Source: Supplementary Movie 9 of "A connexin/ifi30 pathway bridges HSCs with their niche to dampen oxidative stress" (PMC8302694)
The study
The authors use living zebrafish embryos to ask how hematopoietic stem and progenitor cells (HSPCs) and the cells around them in the caudal hematopoietic tissue (CHT, in the tail) deal with reactive oxygen species, and whether connexin channels between cells matter. One approach is to block these channels with the drug heptanol.

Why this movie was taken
It is the non-treated control for a heptanol-treated movie. A kdrl:mCherry;cmyb:GFP embryo, anaesthetised and embedded in agarose, is filmed in the CHT at 28.5 °C by confocal microscopy. Red (kdrl:mCherry) marks endothelial cells; green (cmyb:GFP) marks HSPCs. Single panel; maximum projections of z-stacks (7 µm steps), CHT turned horizontal, drift corrected where needed, green background subtracted. Stated timing: every 10 min for 7 h, from about 41 to 48 hours post fertilisation; the file has 37 frames, fewer than this implies, and no printed clock. Scale bar 20 µm.

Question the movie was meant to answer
Without treatment, what happens over time to the number and behaviour of the green cells in the CHT?

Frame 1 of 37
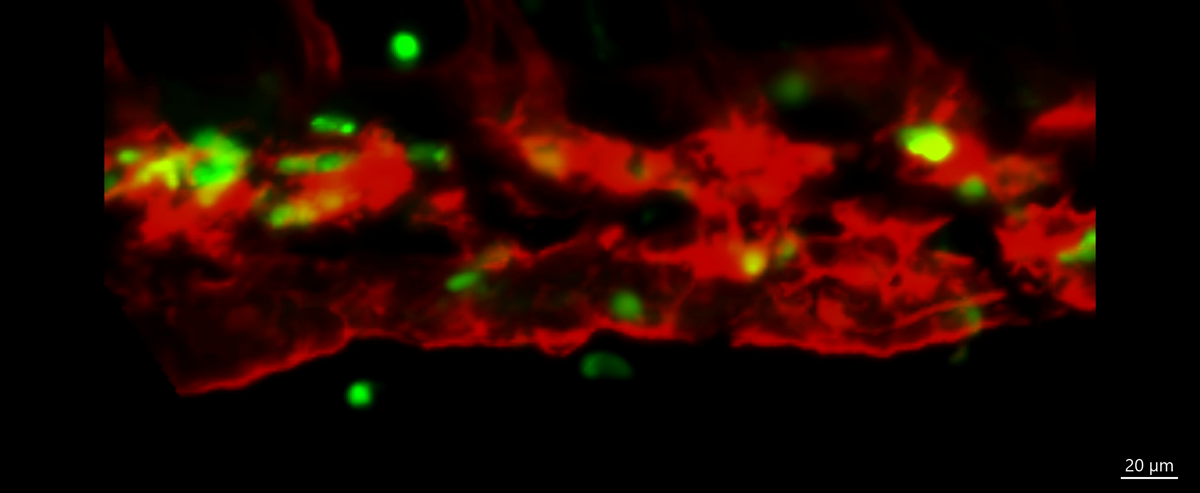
The caudal hematopoietic tissue is a temporary nursery for blood stem cells in the embryo's tail. From other work, HSPCs arise from the endothelium of the dorsal aorta, enter the circulation, and begin lodging here before about 48 hours. Endothelial cells of the venous plexus wrap around them, and stromal cells, unlabelled here, help anchor and feed them. The HSPCs then divide, and many later leave for the thymus and kidney. Connexin channels could let them share small molecules, possibly including reactive oxygen species, with niche cells. This untreated embryo gives the baseline for blocking those channels with heptanol.

At about 41 hours the niche is built and partly occupied. kdrl:mCherry endothelium forms a branching plexus around dark gaps, with intersegmental vessels rising dorsally and a continuous ventral vessel edge. Roughly fifteen to twenty cmyb:GFP cells, of uneven brightness, lie mostly singly or in small groups along it, the densest at one end. Some overlap mCherry, as in the close-up; they may retain it from their endothelial origin, but projection also superimposes cells at different depths. The few round cells outside the vessels may not be HSPCs. One frame cannot separate lodged cells from passing ones.

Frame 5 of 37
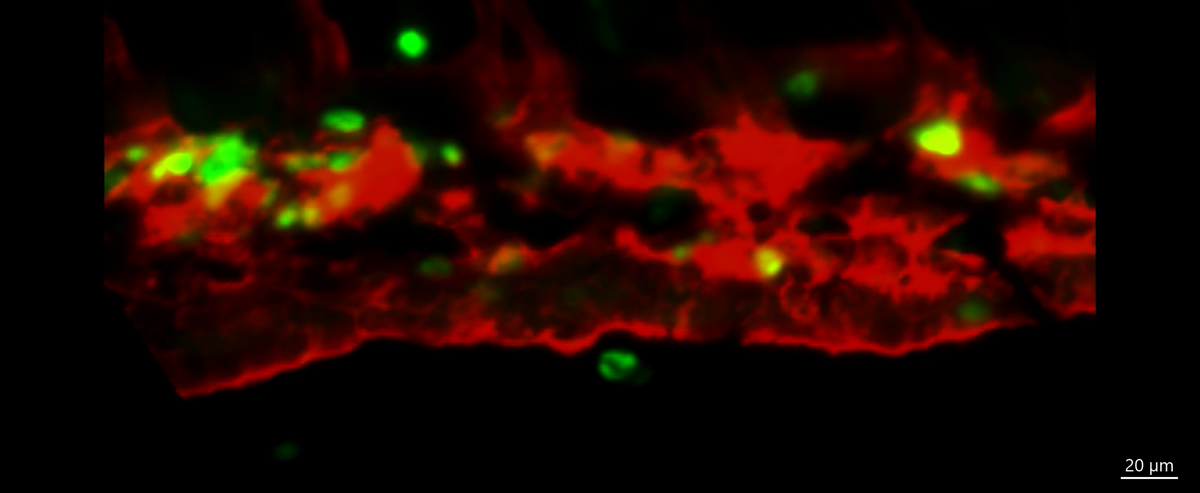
The niche is holding some HSPCs while others come and go, so it behaves as a mix of lodging and transit. The crowded group at one end, the very bright cell below an intersegmental vessel and a cell in the mid-plexus stay put across all five frames, despite the flow expected in these vessels, so they are probably anchored to endothelium or stroma. By contrast, a cell over the ventral vein is gone from its place by the next frame and another soon disappears at the field edge. They may have been carried off or crawled away; at this sampling, their paths are lost.

Beside the bright cell, a smaller lodged cell rounds and brightens, then stretches along the endothelium. That fits crawling or flattening against the wall; no division is visible.

Outside the vessels, one cell elongates and travels ventrally while fading, probably moving out of focus. Another stays near the vein but changes shape. Such behaviour suggests tissue myeloid cells expressing cmyb:GFP, strengthening the earlier doubt that they are HSPCs.

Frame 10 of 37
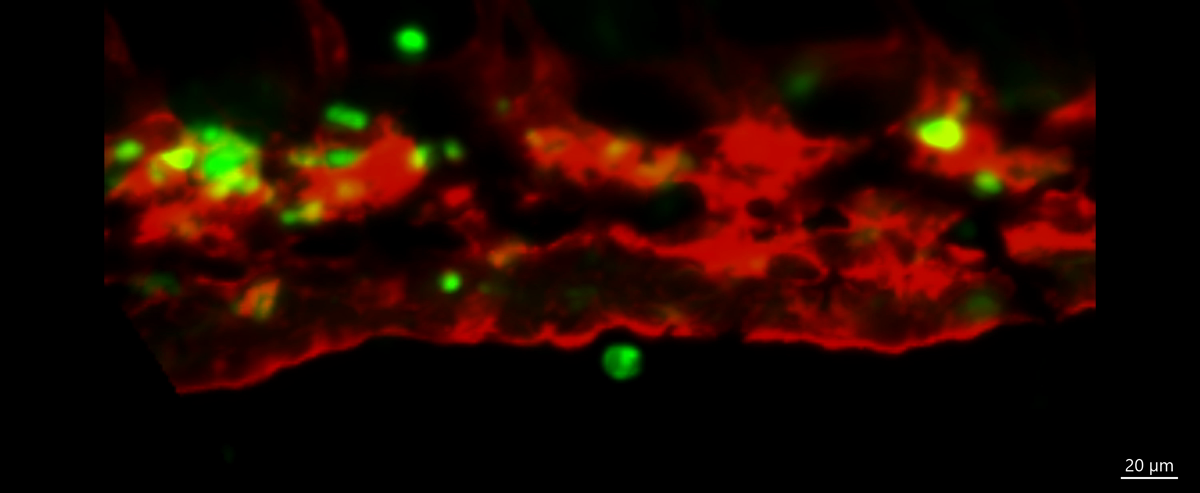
The niche keeps exchanging individual HSPCs while its overall occupancy stays about the same. The mid-plexus cell I described as probably anchored stays until frame 7, then is essentially gone by frame 8; its hold was temporary. Departure is likelier than gradual loss of reporter, though a shift in depth could contribute.

Meanwhile cells accumulate in the ventral vein region. A faint cmyb:GFP cell appears there, and by frame 8 a cell carrying both reporters sits against it. The double-labelled cell remains through frame 10 while its partner's GFP fades. Its compact mCherry signal suggests retained endothelial protein from a recent origin in the aorta, although overlap in projection is possible. A neighbouring cell shifts only several micrometres, brightens and rounds, which suggests slow crawling rather than free flow.

Another GFP cell becomes distinct at the edge of the dorsal plexus. The crowded group persists, and the small cell beside the brightest one rounds again without leaving. No division can be confirmed.

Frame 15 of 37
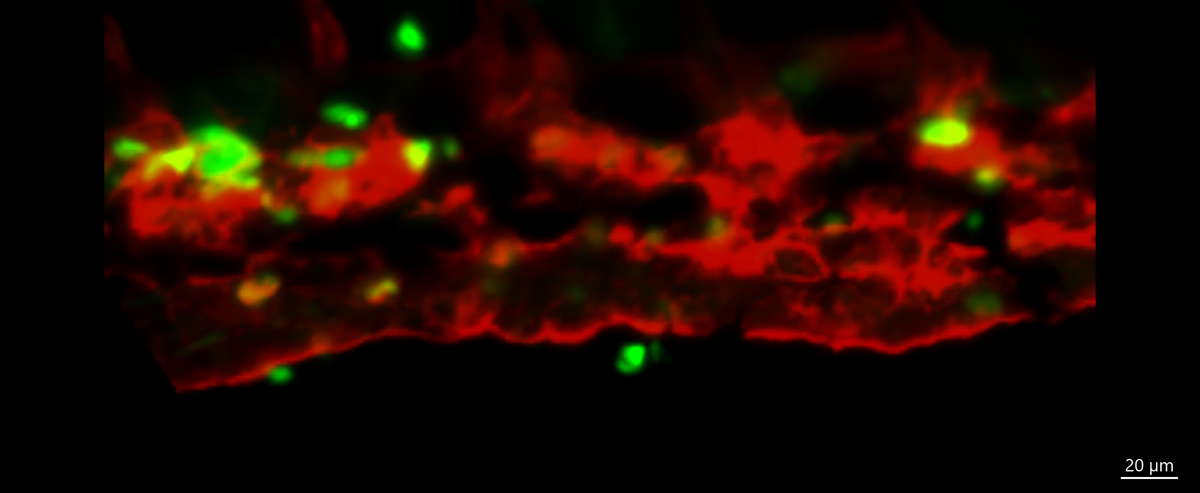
The niche now shows different residence times side by side: HSPCs that hold a site for many frames, one that crawls, and cells that touch down briefly. The crowded group and the brightest cell below the intersegmental vessel persist, while the cell at the dorsal plexus edge brightens in place, so these are probably firmly lodged. In the plexus, a cmyb:GFP cell appears at frame 12; a similar one lies about 35 µm away at frame 13, then neither remains. This could be one cell rolling or two brief visitors.

In the ventral vein, the double-labelled cell rounds and then flattens without leaving, and a GFP neighbour touches it only at frame 13. The nearby round cell stretches at frame 11 and crawls toward it in short steps, about 25 µm from frame 10 to 15. By frame 15 it looks double-labelled, but the mCherry strand it covers was there before it arrived, so this is overlap with endothelium rather than a second double-labelled cell. "Accumulate" was therefore too strong: movement and brief visits describe this region better.

Outside the vein, another cell arrives and flattens against its wall, and the older one becomes irregular, supporting myeloid identity.

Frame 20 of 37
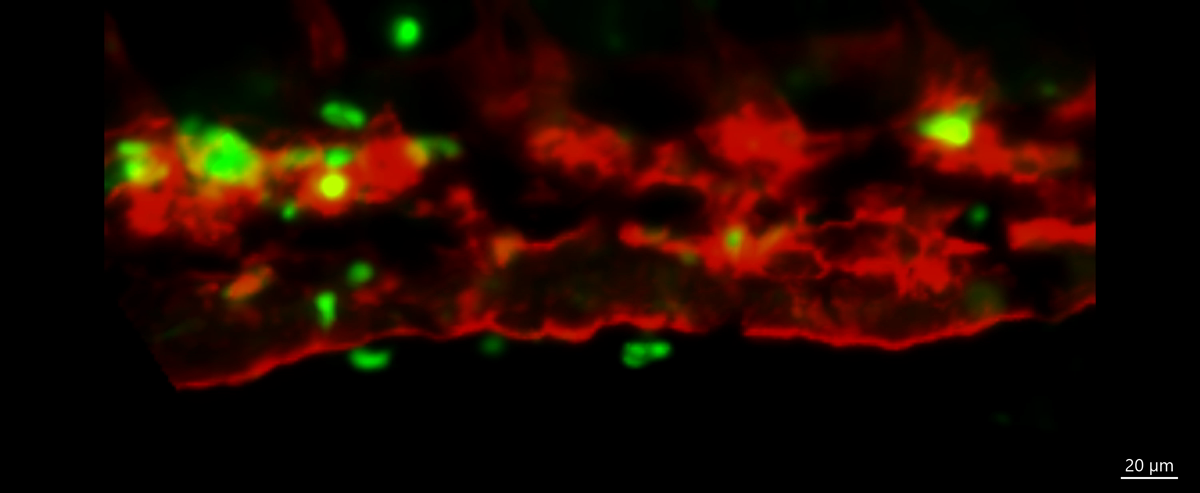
The niche is still turning over HSPCs without a clear change in total occupancy, and lodged cells also move within it. A bright cmyb:GFP cell at the plexus edge holds its place until frame 17, then shifts ventrally. By frame 20 a bright, round cell sits about 30 µm away. It may be the same cell crawling, but a faint resident there could instead have rounded up. Long residence therefore need not mean fixed anchorage, as I implied. Near the intersegmental vessel, the small cell beside the brightest one loses its old site at frame 16, while the bright cell lengthens. A small body touches the bright cell at frame 17, fades at 18 and is gone by 19. Probably the small neighbour moved against it and then left; one cell pinching off a daughter is a weaker possibility.

In the ventral vein, one double-labelled cell remains, its GFP weakening relative to mCherry. The crawling GFP cell moves about 13 µm further at frame 16 and leaves the mCherry strand behind, then stays nearly still and round until it elongates at frame 20, probably gripping the wall. Another bright cell appears only at frame 19, as expected for a brief visitor.

Outside the vein, one cell progresses about 30 µm along the wall, and the irregular cell becomes lobed. This directed crawling further supports myeloid identity.

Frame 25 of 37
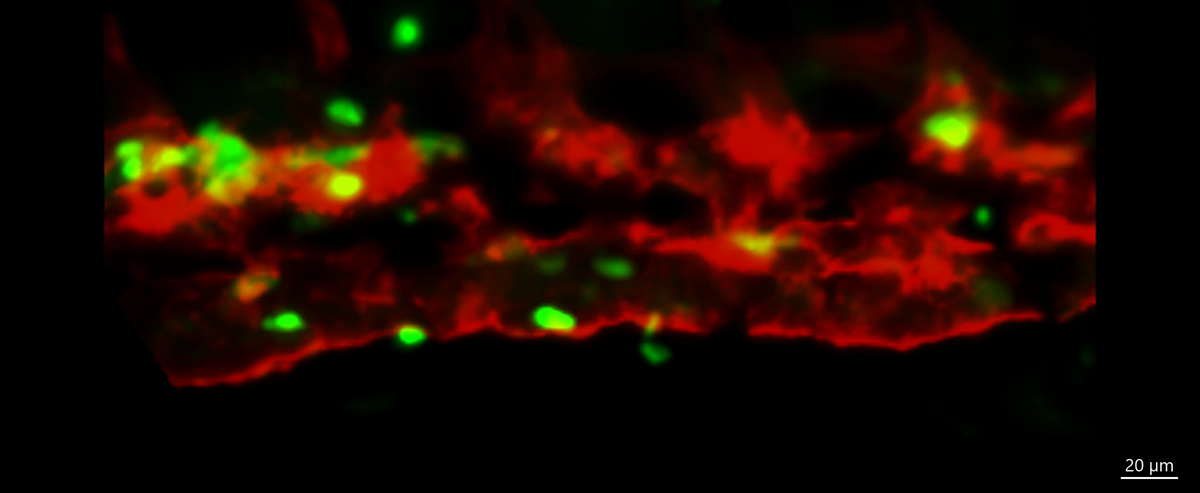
Cells are now moving into the ventral vein as well as crawling within it. Outside the vein, the lobed, presumed myeloid cell pinches into two bodies at frame 21, then looks single again, favouring shape change over division. By frame 24 a thin process reaches from it through the endothelial wall, and by frame 25 it is an hourglass: an outer body, a narrow neck and a small bulb on the luminal side. That is the shape of a cell squeezing through a wall, so it is probably entering the vein. A second presumed myeloid cell crawls to the wall and straddles it at frames 24 and 25; whether it will cross is open.

Inside the vein, the crawling cmyb:GFP cell moves down toward the floor by frame 22, flattens, then creeps along it, covering roughly 15 µm in all, which fits adhesion. Fainter cells change position or vanish between frames, and a bright cell on the floor appears only at frame 25. The old double-labelled cell regains GFP relative to mCherry, so its earlier weakening was probably depth or orientation.

In the plexus, a double-labelled cell brightens, shifts several micrometres and stretches along the endothelium. The rounded cell at the plexus edge becomes teardrop-shaped, then oval, without dividing, which weakens my division idea. The crowded group rearranges but persists.

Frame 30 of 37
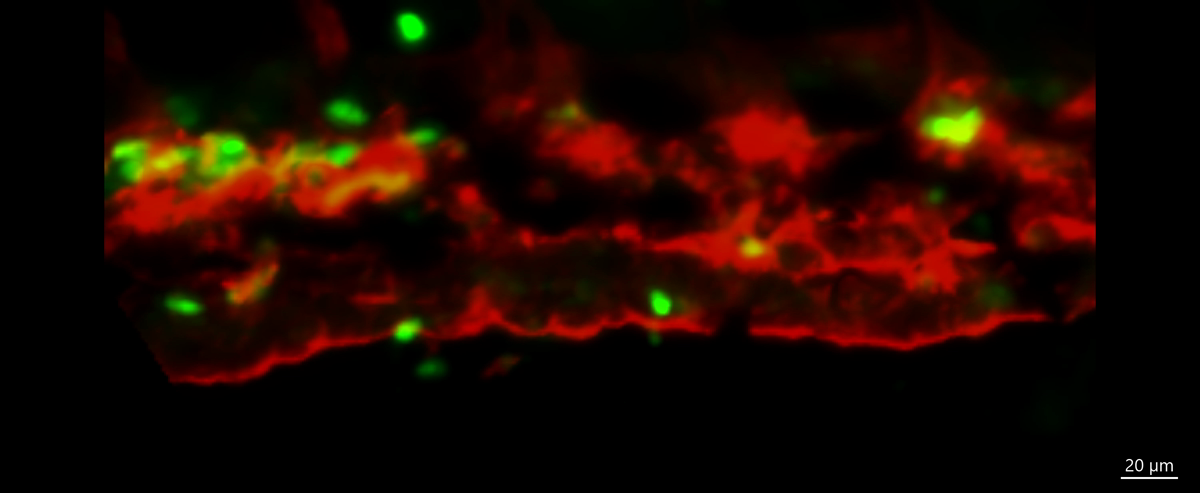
The lobed, presumed myeloid cell completes its passage into the ventral vein. At frame 26 its luminal part is already the larger and brighter, and the outer remnant shrinks until it is almost gone at frames 29 and 30, while the luminal body rounds up beside the wall. Total GFP across the site before and after is about equal, as expected if one cell moved through. The bright floor cell seen at frame 25 is gone by frame 26 and could have drifted here instead, but that would not explain the neck or the shrinking outer part. The second wall cell straddles the endothelium through frame 29 and tips toward the lumen at frame 30.

In the vein, the fainter visitors vanish. The cell that was creeping along the floor alternately rounds and elongates, covering about 35 µm toward the crowded end, mostly after frame 27. The old double-labelled cell narrows into a spindle without leaving.

Lodged HSPCs also change. The bright double-labelled cell at the plexus edge stays compact through frame 29; at frame 30 a dimmer strip about 30 µm long follows the endothelium in its place. Probably the cell has spread along the wall; departure exposing another cell is also possible. The crowded group's GFP falls by about a fifth over the interval, through flattening, depth or loss. A small cell beside the brightest one is present only at frames 28 and 29.

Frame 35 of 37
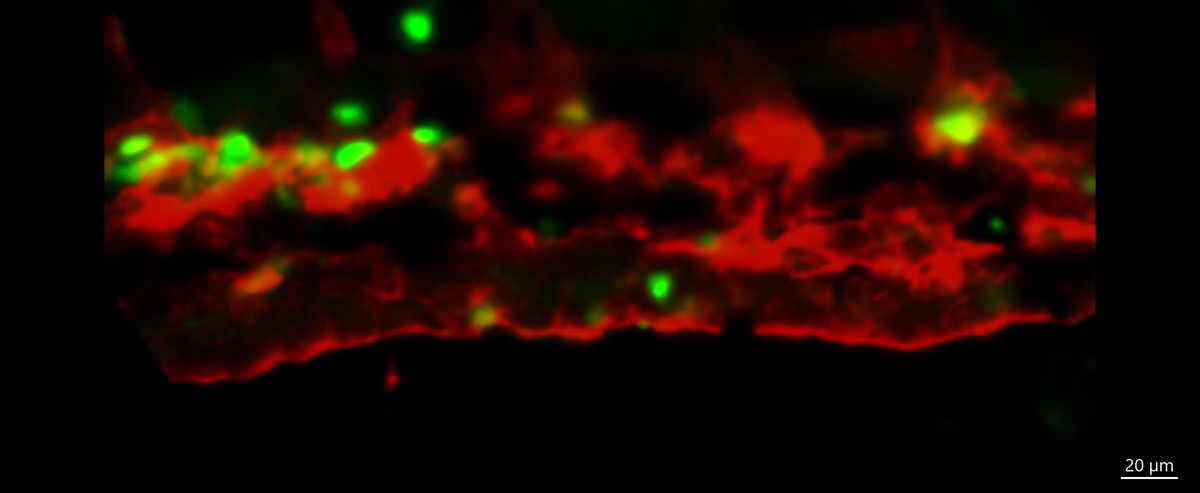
Cells that entered the vein now sit or crawl inside it, while the niche loses a crawling HSPC and keeps its firmly lodged ones. The second presumed myeloid cell, which had been straddling the wall, is inside the lumen by frame 31 and then moves about 25 µm along the floor, away from the crowded group, before settling. The first one stays round and luminal. A third cell travels about 65 µm along the outside of the wall by frame 34, then vanishes as a faint luminal cell appears nearby; this could be another entry, but focus loss is equally plausible.

In the ventral vein, the cmyb:GFP cell crawling toward the crowded end dims and exits at the field edge. The old double-labelled cell remains. In the plexus, the double-labelled cell holds until frame 32 and is gone from its site one frame later, when a faint double-labelled spot lies about 14 µm along the endothelium. It may have crept there and gone deeper, or detached.

The long strip lasts only one frame; a compact body then occupies its place as a GFP cell brightens at the group's end. My spreading idea is therefore less secure, since one cell may have left another behind. Two group members look larger and brighter by frame 34, through rounding, arrival or depth change, without dividing. The brightest lodged cell looks about a quarter smaller at frame 35, by partial loss or a depth shift.

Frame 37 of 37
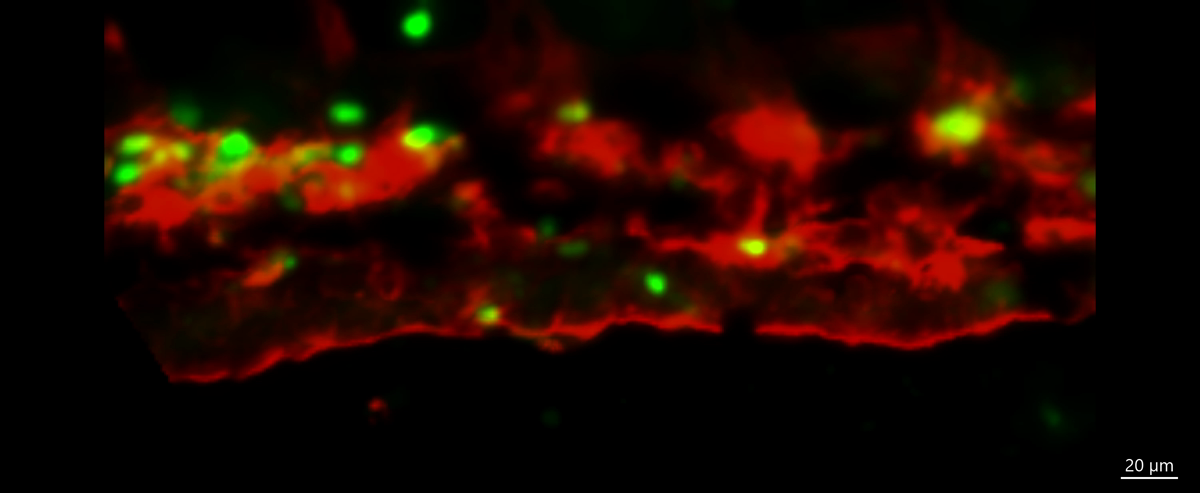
The movie ends with the niche still holding and exchanging HSPCs, without a clear net rise or fall: about fifteen to twenty cmyb:GFP cells remain, close to the start. In the crowded group, a large elongated cell becomes smaller and round by frame 37 as its neighbour at the group's end enlarges and brightens. Because that neighbour was already present, crawling, shape change or a depth shift is likelier than division, and I have confirmed no division in the whole movie.

In the plexus, a faint double-labelled cell brightens and advances about 15 to 20 µm along the endothelium, ending at the site vacated at frame 33. It may be the same cell returning by adhesive crawling, though a new arrival is possible. A faint floor cell and the cell in the plexus gap disappear, while another faint cell appears above the vein. The two presumed myeloid cells that came through the wall stay, one round in the lumen and one on the floor. The cell below the intersegmental vessel also holds its site, but it now covers about half its starting area, so part of it may have left or moved out of focus. The old double-labelled vein cell remains, with a compact GFP body at its tip, possibly a neighbour.

For this untreated embryo, the baseline is therefore prolonged lodging with local movement, turnover and entry of cells from outside the vein.

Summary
The caudal hematopoietic tissue retains HSPCs by letting them lodge against its endothelium and probably stromal cells, unlabelled here. From other work, lodged HSPCs sit in a pocket of several endothelial cells with one stromal contact (PMC9391045), and this niche supports their division before they colonise later organs. At the start (about 41 hours), roughly fifteen to twenty cmyb:GFP cells already occupied it. Through frame 37, some six to seven hours later by the uncertain timing, the crowded group and the bright cell below an intersegmental vessel persisted, though group members rearranged and the bright cell shrank to about half its area.

Other cells exchanged around this population. A mid-plexus cell lodged until frame 7 and was gone by frame 8, while brief visitors appeared for single frames. What is probably one GFP cell crawled through the ventral vein from about frame 6 until it left the field after frame 32, about 105 µm net in steps of 15 µm or less. A double-labelled vein cell stayed from frame 8 to the end, repeatedly changing shape. Outside the vein, presumed myeloid cells crawled along its wall; two probably passed through it into the lumen, at frames 24–29 and 24–31. Arrivals and losses roughly balanced, and I confirmed no division.

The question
The movie answers the question partly. Without treatment, cmyb:GFP cell number shows no clear net rise: bright bodies average about 21 over the first eight frames and 18 to 19 over the last eight, within a frame-to-frame scatter of 14 to 25, and including some probable non-HSPCs. GFP in the crowded group rose by about a third to frames 23–24 and was back near its starting level by frame 30, so the middle of the movie was not flat, but shape, depth and arrivals could all contribute. Behaviour is clearer. Persistent lodging spans frames 1–37, turnover shows at frames 7–8 and 12–14, slow crawling at frames 6–32, and entry from outside at frames 24–31.

Overlapping cells and depth shifts could hide modest expansion, and sampling of ten minutes or more loses fast paths and may miss divisions. In other control embryos, cmyb:GFP cells in this tissue increased between 54 and 60 hours (PMC9531293), so expansion may mainly follow this window. One embryo also gives no measure of variation. This movie supplies a baseline of retention with exchange, but cannot show what heptanol changes or whether connexins or reactive oxygen species are involved.

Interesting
A lobed cell outside the vein pushed a thin process through the wall at frame 24, became an hourglass across it at frame 25, and was luminal and round by frame 29, with about the same total GFP as before. Entry into the vein is likely, with moderate to high confidence; a nearby floor cell that vanished at frame 26 is the main alternative source of the luminal body. A second cell straddled the wall at frames 24–29 and then crawled about 25 µm inside. Cells counted in the lumen are therefore not all newly lodged HSPCs. Their myeloid identity is a guess from behaviour, although most cmyb:GFP cells in control larvae also express the myeloid regulator pu.1 (PMC5105072). Finer z-stacks with a macrophage or neutrophil reporter would test it.

The double-labelled vein cell kept mCherry from frame 8 onward. It may be a recent aortic descendant retaining endothelial protein, or a cell overlapping endothelium, as happened briefly to the crawling cell at frame 15. Its persistence is fairly certain, its origin not. Photoconverting aortic endothelium beforehand and resolving single planes would test this.

The brightest lodged cell holds its site throughout but shrinks from about 18 by 12 µm to 12 by 10 µm, and small bodies appear beside it at frames 17 and 28–29. It may be a tight pair or cluster that loses members, but brightness, projection and a depth change could also alter its size. Confidence is low; nuclear and membrane reporters would count cells and reveal divisions.

